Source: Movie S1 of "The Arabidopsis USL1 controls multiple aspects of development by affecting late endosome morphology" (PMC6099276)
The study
The authors picked up the usl1 mutant in a screen for Arabidopsis thaliana plants with abnormal leaves. They study the USL1 protein using fluorescent fusions, crosses to membrane-compartment marker lines, and protein interaction tests.

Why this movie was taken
It is part of the work on where USL1 is found inside the cell. Plants are from a cross between usl1-1 mutants carrying USL1-GFP under its own promoter and a marker line expressing RABF2a-mCherry, which labels late endosomes/multivesicular bodies/prevacuolar compartments. No drug treatment is mentioned. Three panels show the same field: left, USL1-GFP (green); middle, RABF2a-mCherry (red); right, the merge, where overlapping signal looks yellow to orange. Live confocal imaging; the tissue is not stated for this movie. There are 10 frames; the clock above each panel runs from 0 to about 2 min 19 s (roughly 15 s apart if evenly spaced). The separate clock at top right appears to be playback time. Scale bar given as 60 µm.

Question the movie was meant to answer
How does the distribution of USL1-GFP compare with that of RABF2a-mCherry over time?

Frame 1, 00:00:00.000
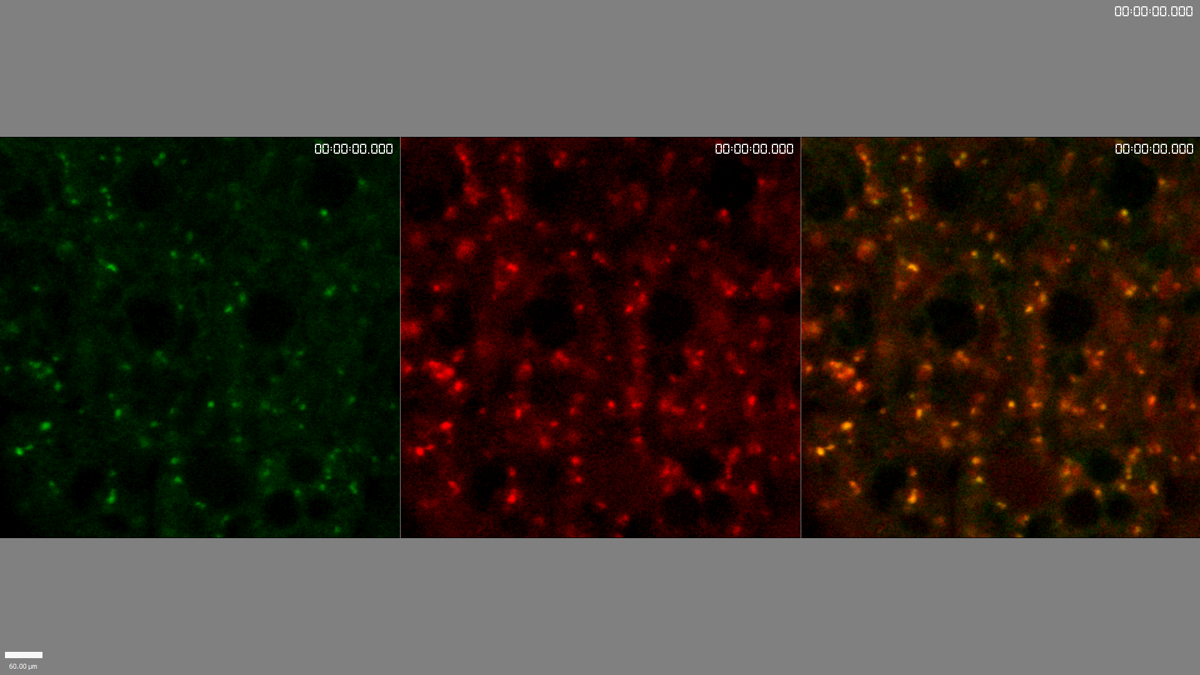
These plant cells sort membrane traffic bound for the vacuole through multivesicular late endosomes, the compartments marked here by RABF2a-mCherry. RABF2a is a Rab5-type GTPase. From other work, endocytosed proteins and newly made vacuolar cargo converge on these bodies, which mature through a Rab5-to-Rab7 exchange and fuse with the vacuole (PMC7203423). The movie asks whether USL1, expressed from its own promoter in the usl1-1 mutant, occupies the same compartments and stays with them as they move.

At the start, USL1-GFP is concentrated on small, discrete bodies above a faint cytoplasmic haze, which suggests a membrane-associated pool alongside a dispersed one. Nearly every distinct USL1 body lies on a RABF2a body, against about 15% when one pattern is displaced sideways, so crowding alone cannot explain the overlap. RABF2a also marks larger, blurred patches with little USL1; these may be endosome groups with less USL1 or another labelled membrane. Several rounded regions, probably vacuoles, exclude both proteins, but a large one near the lower centre excludes only USL1 and contains diffuse mCherry, so it could be a nucleus or a vacuole holding released mCherry. The printed scale would make the bodies more than 10 µm wide, against about 0.34 µm for such endosomes in root hairs (PMC4731515), so I would not size them from it. One time point cannot show whether USL1 stays on a body.

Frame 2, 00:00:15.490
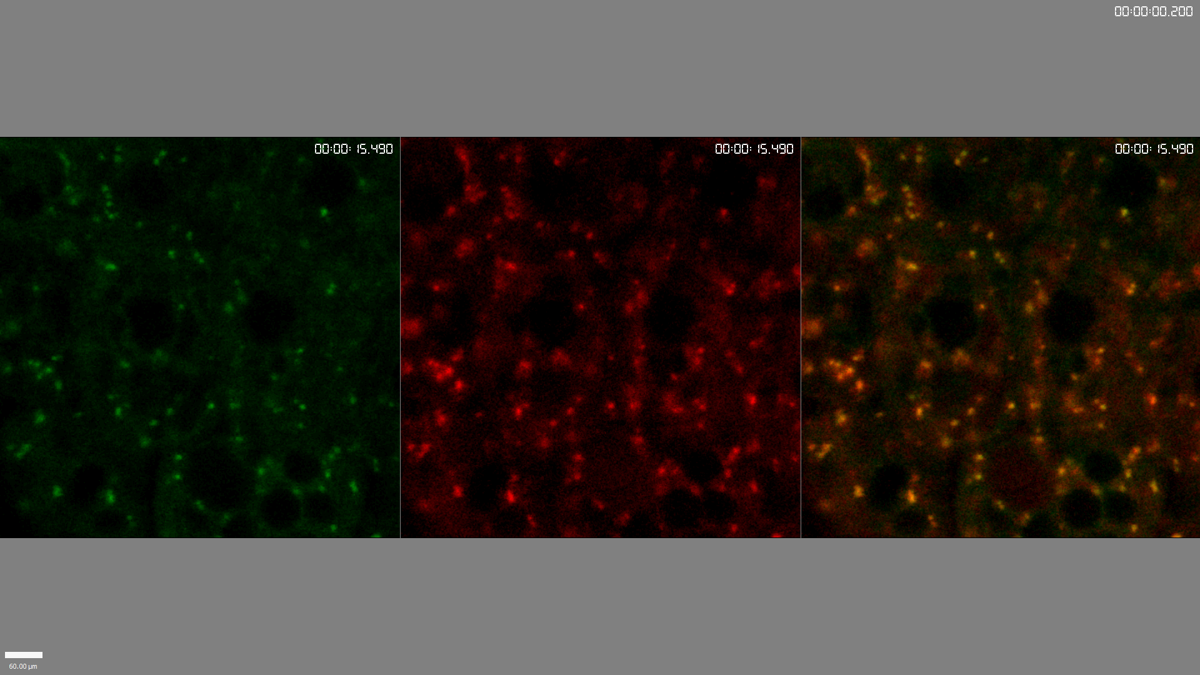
Most of these late endosomes stay nearly in place over about 15 s, and USL1 stays with them: the chain of bodies in the upper left and many scattered ones keep both USL1-GFP and RABF2a-mCherry. This suggests that USL1 remains associated with the compartment for at least this long, although individual molecules could still exchange with the cytosol.

A smaller number of bodies shift or fade, mainly in the lower left. On the left-hand side of one dark vacuole-like region, a loose RABF2a body becomes more compact and moves about a body's width toward that region, and the USL1 there, faint and split before, draws into one brighter spot at the same place. In other plant cells, endosome motility depends on actin, microtubules and myosins (PMC4731515); here, local jostling could explain such short moves.

RABF2a-mCherry dims by about a quarter across the field, USL1-GFP by less than a tenth. A focal shift should dim both, so the difference is probably bleaching of mCherry and not loss of RABF2a from membranes.

The large rounded region near the lower centre still holds diffuse mCherry without USL1, so that contrast is not a passing one.

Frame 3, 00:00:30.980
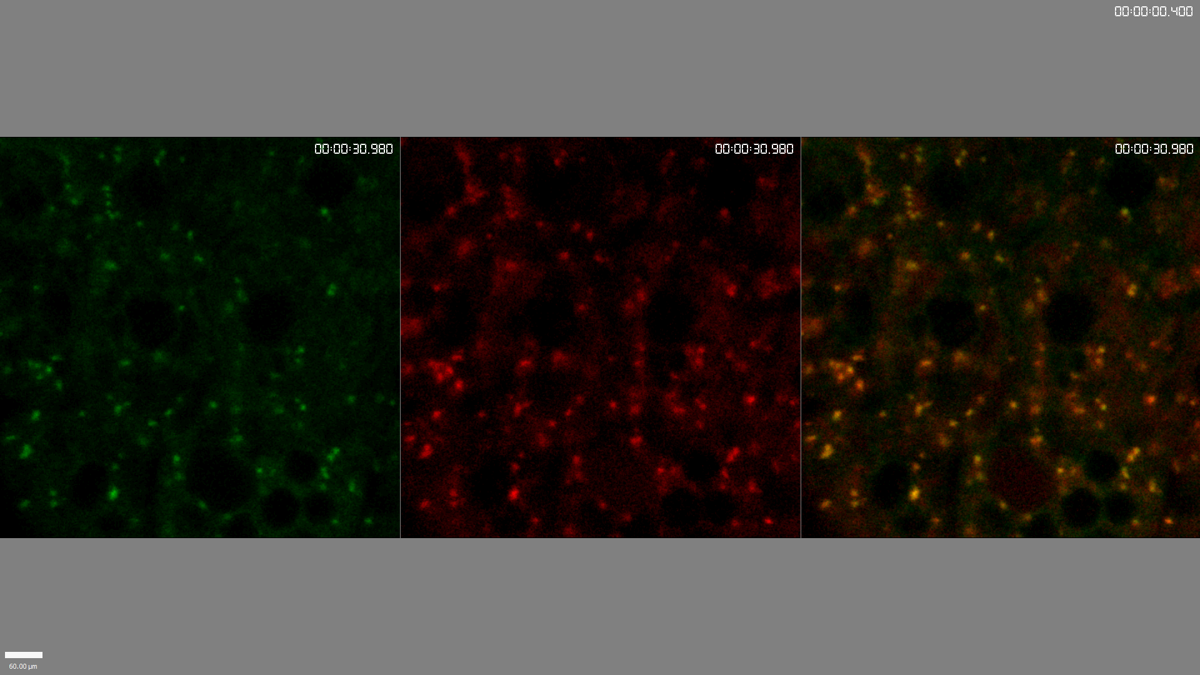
USL1 remains on the RABF2a-positive late endosomes through a second interval, including some that rearrange. Most bodies barely move, among them the upper-left chain and the cluster near the left edge, where both markers keep their pattern. Near the lower-left margin, a close group of RABF2a bodies opens: the outermost slips about a body's width away while the others draw into a tight pair, and USL1 follows both changes. Different moves within one group support both proteins being on the same membranes, because tissue drift would carry all its members together.

Beside the lower-left dark region, the body on its right becomes more compact and brighter in both markers, while the body on the opposite side gives way to two smaller spots, each carrying RABF2a and USL1. Endosomes are probably clustering, separating or moving through the optical section; the frames cannot resolve fusion, division or new recruitment.

RABF2a patches with little USL1 also persist, so the overlap is still incomplete. The large rounded region stays diffusely labelled only in the mCherry channel, which doesn't settle whether it is a nucleus or a vacuole.

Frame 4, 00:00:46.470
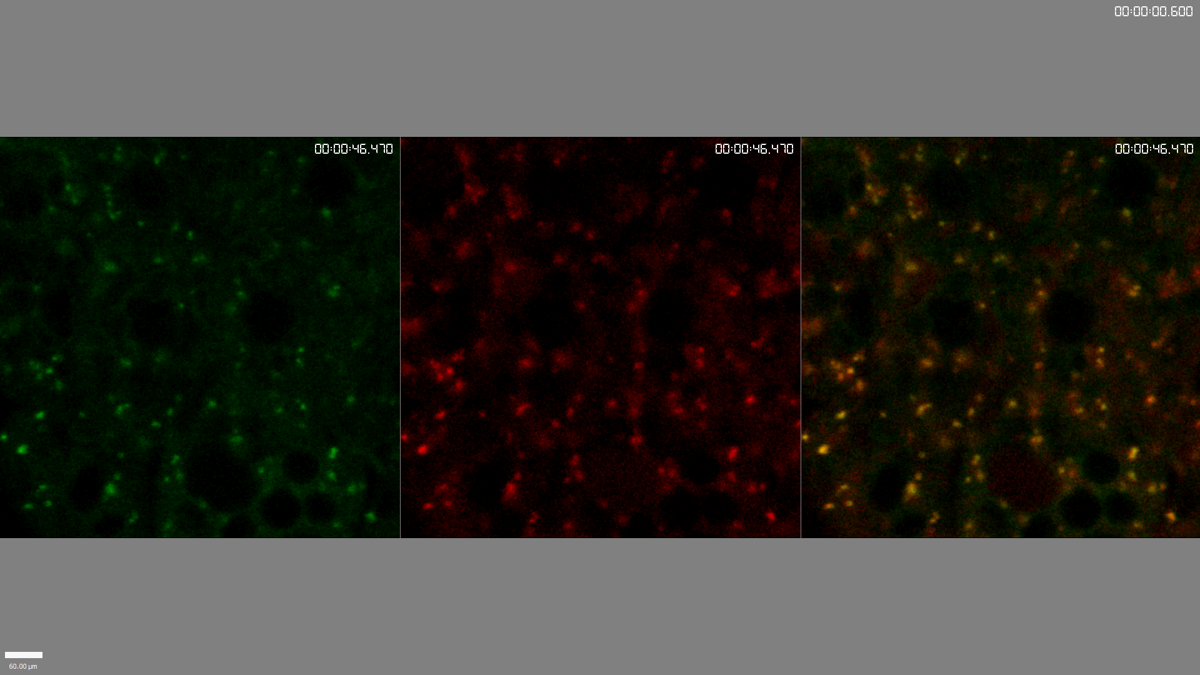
USL1 stays with RABF2a on late endosomes as individual bodies rearrange, now over about 46 s. The body beside the lower-left dark region, compact and bright 15 s ago, becomes dimmer and more drawn out along that region's edge in both channels. Near the left margin the opposite happens: a loose pair or small group tightens into one compact bright body carrying both markers. Because the earlier compaction has reversed, it is better explained by endosomes shifting, turning or crossing the focal plane than by lasting fusion or recruitment. The new compact body could likewise be two endosomes brought close together, since neighbours this near cannot be reliably resolved.

Most other bodies, including the upper-left chain, barely move, so long-range transport is not evident at this sampling; short excursions between frames could be missed. The RABF2a patches with little USL1 also persist, so the unequal overlap seems stable rather than momentary.

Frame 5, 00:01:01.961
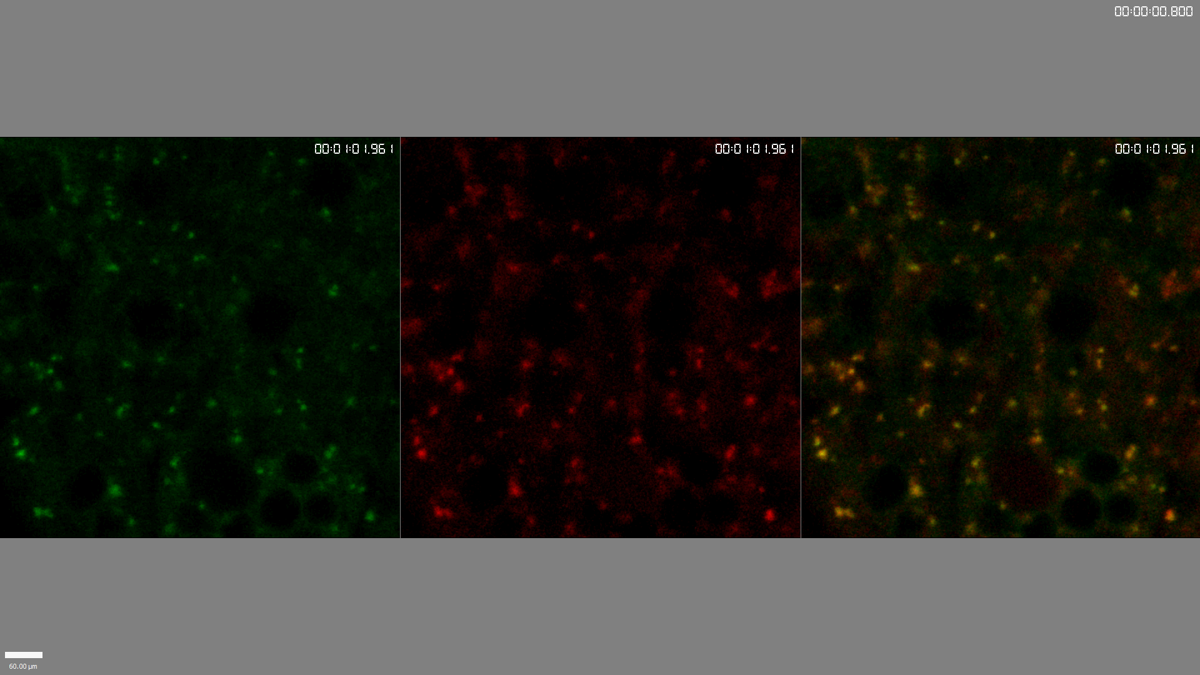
The late endosomes keep jostling locally, and USL1 stays with RABF2a as they do, now for about a minute. Near the left margin, the compact body holds its place and brightness while a separate body that lay at the field's edge moves inward, by more than its own width, to sit just above it. Both carry both markers throughout, so USL1 travels with the one that moves. This looks like one endosome or small group approaching another; whether they touch cannot be resolved.

Near the bottom left, scattered spots give way to a brighter, elongated pair in both channels, as expected if two of them have drawn together, although new bodies entering the section could contribute. The body beside the nearby dark region does not tighten: its USL1 spreads into a broader, dimmer patch as the region's outline becomes rounder, so a shifting vacuole-like boundary may be moving its neighbours.

Near the lower right edge, one body stands out more in RABF2a than in USL1, and it keeps its RABF2a brightness while mCherry dims elsewhere; moving better into focus would do this, so it cannot show new Rab recruitment. Elsewhere, including the upper-left chain, most bodies hold position, and RABF2a patches with little USL1 remain.

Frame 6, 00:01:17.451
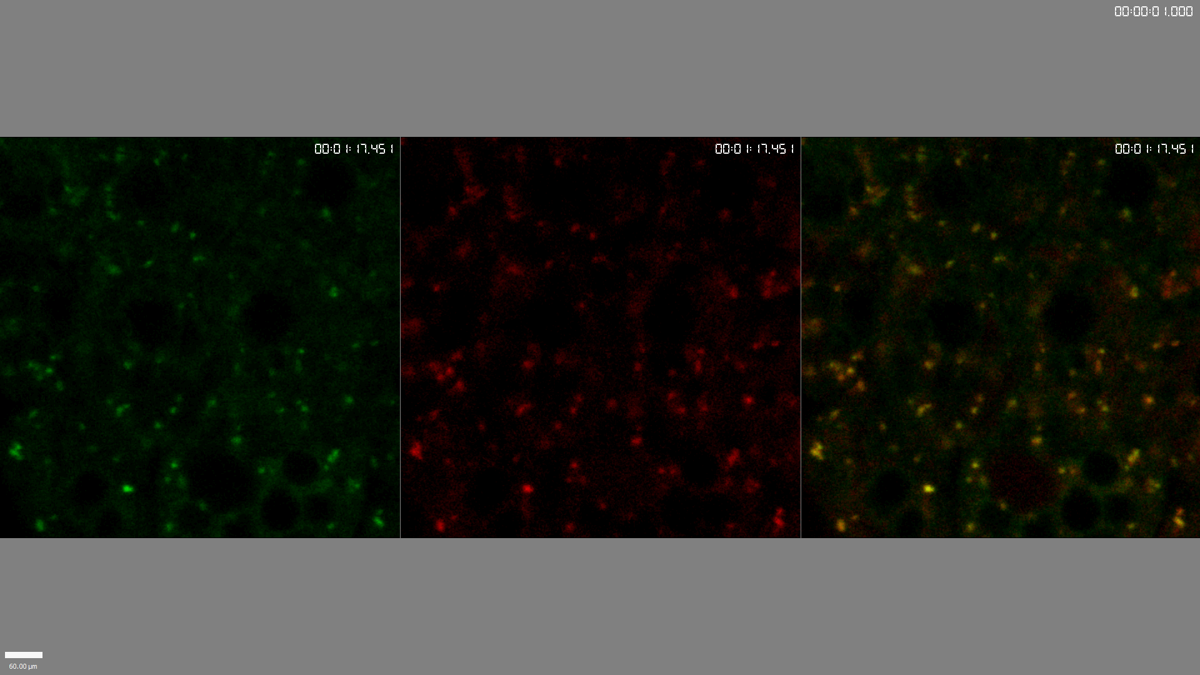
USL1 and RABF2a keep travelling together, and the best case is the body beside the lower-left dark region. It draws into a single compact spot, now among the brightest in both channels, and sits farther from that region's edge. Its peak USL1 signal doubles while its total hardly changes, so the brightening reports endosomes clustering or coming into focus, not new USL1 arriving.

At the left margin, the two neighbouring spots close to about half their separation and become one lobed body, still with both markers and no loss of total USL1. In root hairs, late endosomes can pair and move together for up to about a minute and then part without fusing, while longer-lasting brightening suggests clustering or fusion (PMC4731515); one interval cannot separate these here. The bottom-left pair also shifts toward the field's lower edge in both channels.

Near the lower right edge, where RABF2a outweighed USL1, the signal now resolves into an upright pair. The lower part carries strong USL1, while the upper part has RABF2a with much less, so neighbouring endosomes may carry different amounts.

The upper-left bodies barely move, so the mobility remains local, mostly in the lower part of the field.

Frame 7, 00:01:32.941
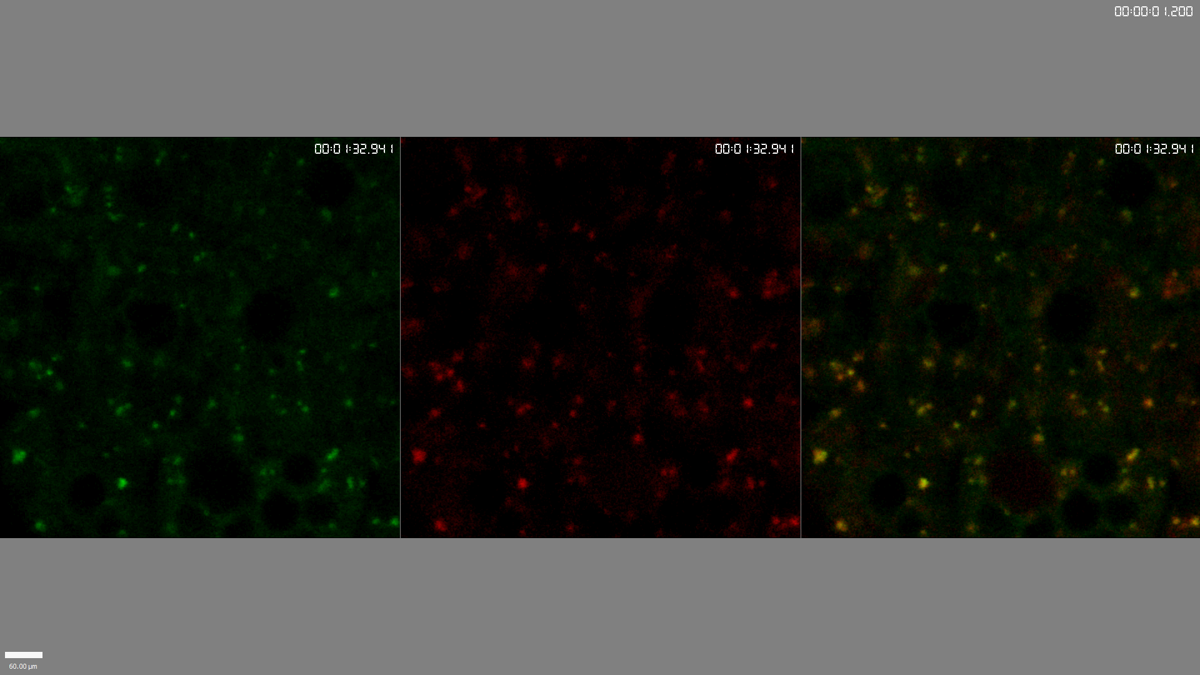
USL1 and RABF2a continue to move together, and this interval gives stronger evidence that they share endosomes. The bright body beside the lower-left dark region stays compact as it moves mainly upward along that region's side, by most of its own width, while the left-margin body tightens and shifts the opposite way, downward and slightly inward, by a similar distance. Both markers follow each displacement. Because the two bodies move in opposing directions while most neighbours stay put, uniform tissue drift cannot explain it; local cytoplasmic or cytoskeletal forces probably do.

At the lower right edge, the upright pair becomes roughly sideways and its two parts lie about twice as far apart. Both parts now carry clear USL1, only slightly more relative to RABF2a in the outer one, so the strong imbalance within the pair has lessened. The members cannot be matched across the interval, and a different endosome may have entered the section. Just above, a blurred patch resolves into two small spots in both channels, more likely endosomes separating or coming into focus than dividing. The upper-left chain remains nearly fixed.

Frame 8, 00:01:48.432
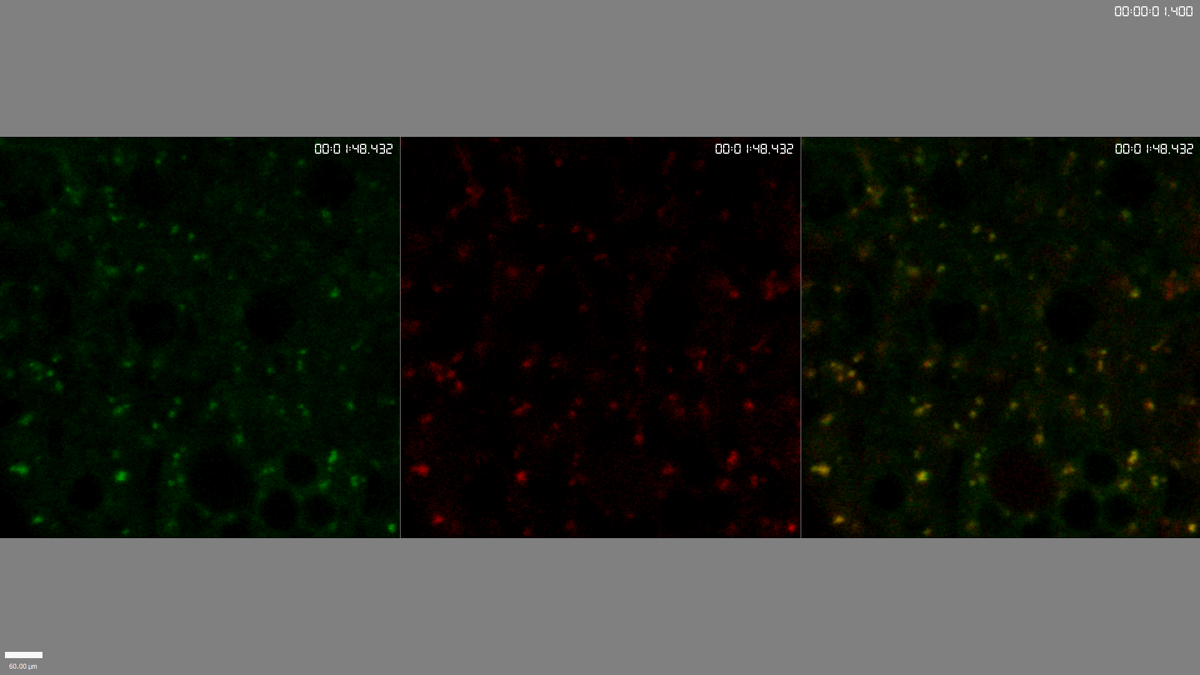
The late endosomes keep shifting over short distances with USL1 aboard. The left-margin body continues toward the field's lower edge, by more than its own width, and flattens sideways into two lobes, while another body above it moves downward and outward. The body beside the lower-left dark region instead edges upward, becoming dimmer and less compact in USL1 without losing total USL1 signal. Both USL1 and RABF2a follow all three, extending the opposing movements seen in the previous interval and again arguing against whole-field drift. The flattening and loosening probably reflect neighbouring endosomes turning or separating, since neither marker leaves the other behind.

At the lower right edge, the two-part body is replaced by one compact spot carrying both proteins. The inner part could have closed up against the outer one, left the section or moved away, so any difference in USL1 content between them cannot be followed further. Most upper-left bodies still hold position. After nearly 110 s, USL1 appears persistently associated with these endosomes, although exchange of individual molecules remains untested.

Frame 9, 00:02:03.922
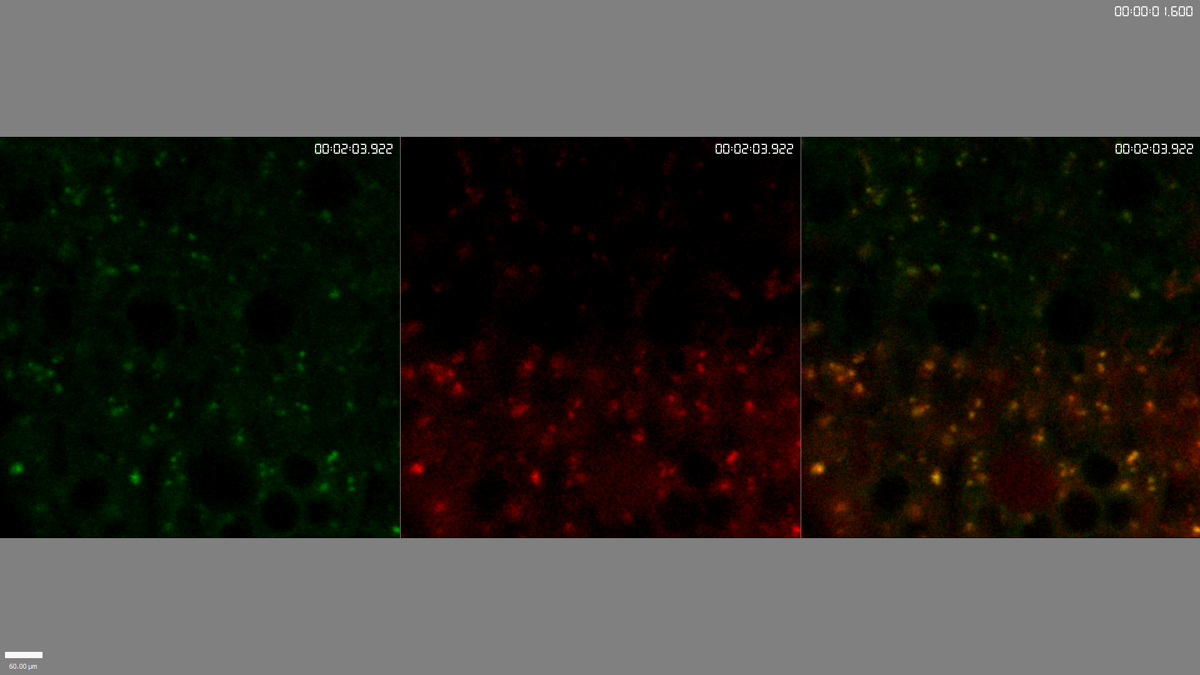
USL1 stays with RABF2a on late endosomes beyond two minutes, and one of the clearest shared moves occurs now. The body beside the lower-left dark region shifts sideways, well over its own width, away from that region's edge, carrying both markers, while the left-margin body becomes more compact but hardly moves. Transport or cytoplasmic flow could drive such a step. The lower-right body slips toward the field's edge, also with both proteins. Two other lower-left bodies lose most of their USL1 signal and blur in RABF2a, probably by leaving the section.

RABF2a-mCherry brightens across the whole lower half above a roughly straight boundary that ignores cell structure; USL1-GFP shows no matching change. The diffuse signal rises about fourfold, but tracked bright bodies by less than half, the reverse of what Rab recruitment from the cytosol would give. This is almost certainly an illumination or detection change partway through the scan, so the merge's shift toward RABF2a does not show USL1 loss.

The brighter signal does confirm that the large rounded region contains diffuse mCherry, while the smaller dark regions nearby largely exclude it. They probably differ in identity, perhaps a nucleus among vacuoles, though this remains unproven.

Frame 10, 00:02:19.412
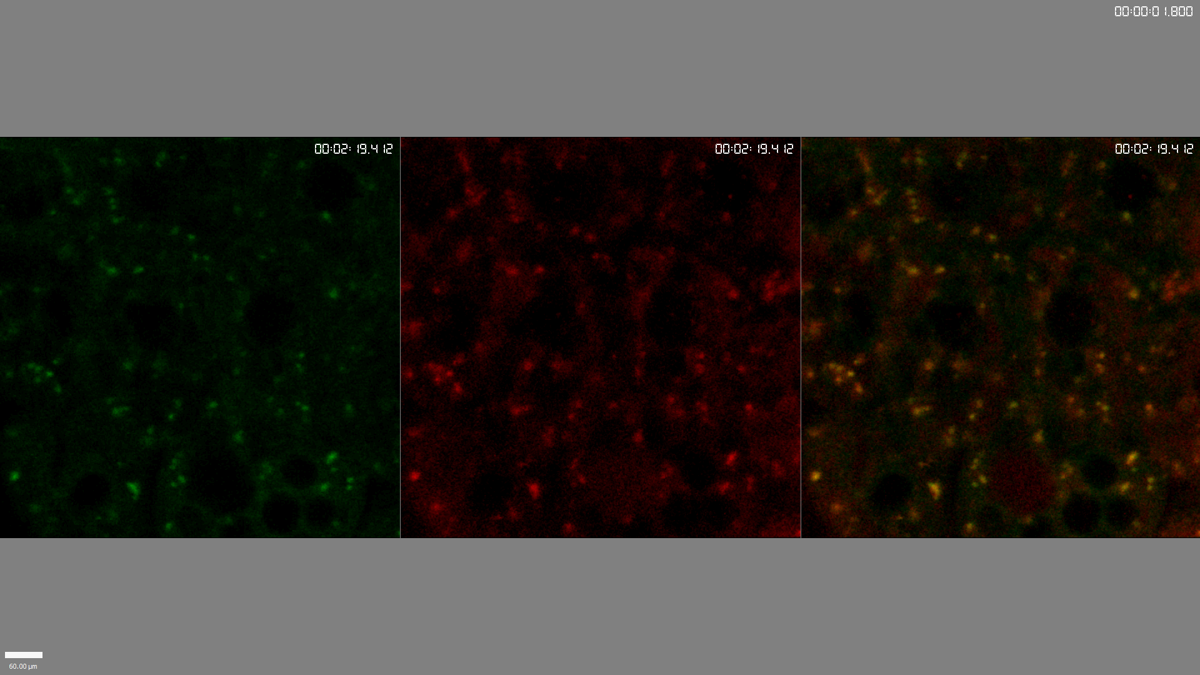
USL1 stays on RABF2a-positive late endosomes to the end of the movie, about 2 min 19 s, including those that keep moving. The body beside the lower-left dark region shifts downward by about its own width and lengthens into an uneven shape with no loss of total USL1, probably neighbouring endosomes turning or separating. The left-margin body dims and slips toward the field's edge, and the lower-right body leaves the field or section. Both markers follow each change.

RABF2a-mCherry is now even across the field, and its upper bodies reappear where they were, beside persistent USL1 spots. This supports an acquisition change, not Rab recruitment. Some RABF2a patches still show little USL1, most clearly a broad one near the right edge that has kept its place and pattern since the early frames; its size and irregular outline make a single endosome unlikely.

Dark lines on either side of the large diffuse mCherry region and the smaller dark ones, present since the start, are perhaps one cell's border around a nucleus and vacuoles. Overall, USL1 is stably associated with many late endosomes, though not equally with all; the movie doesn't test its function there or its molecular exchange.

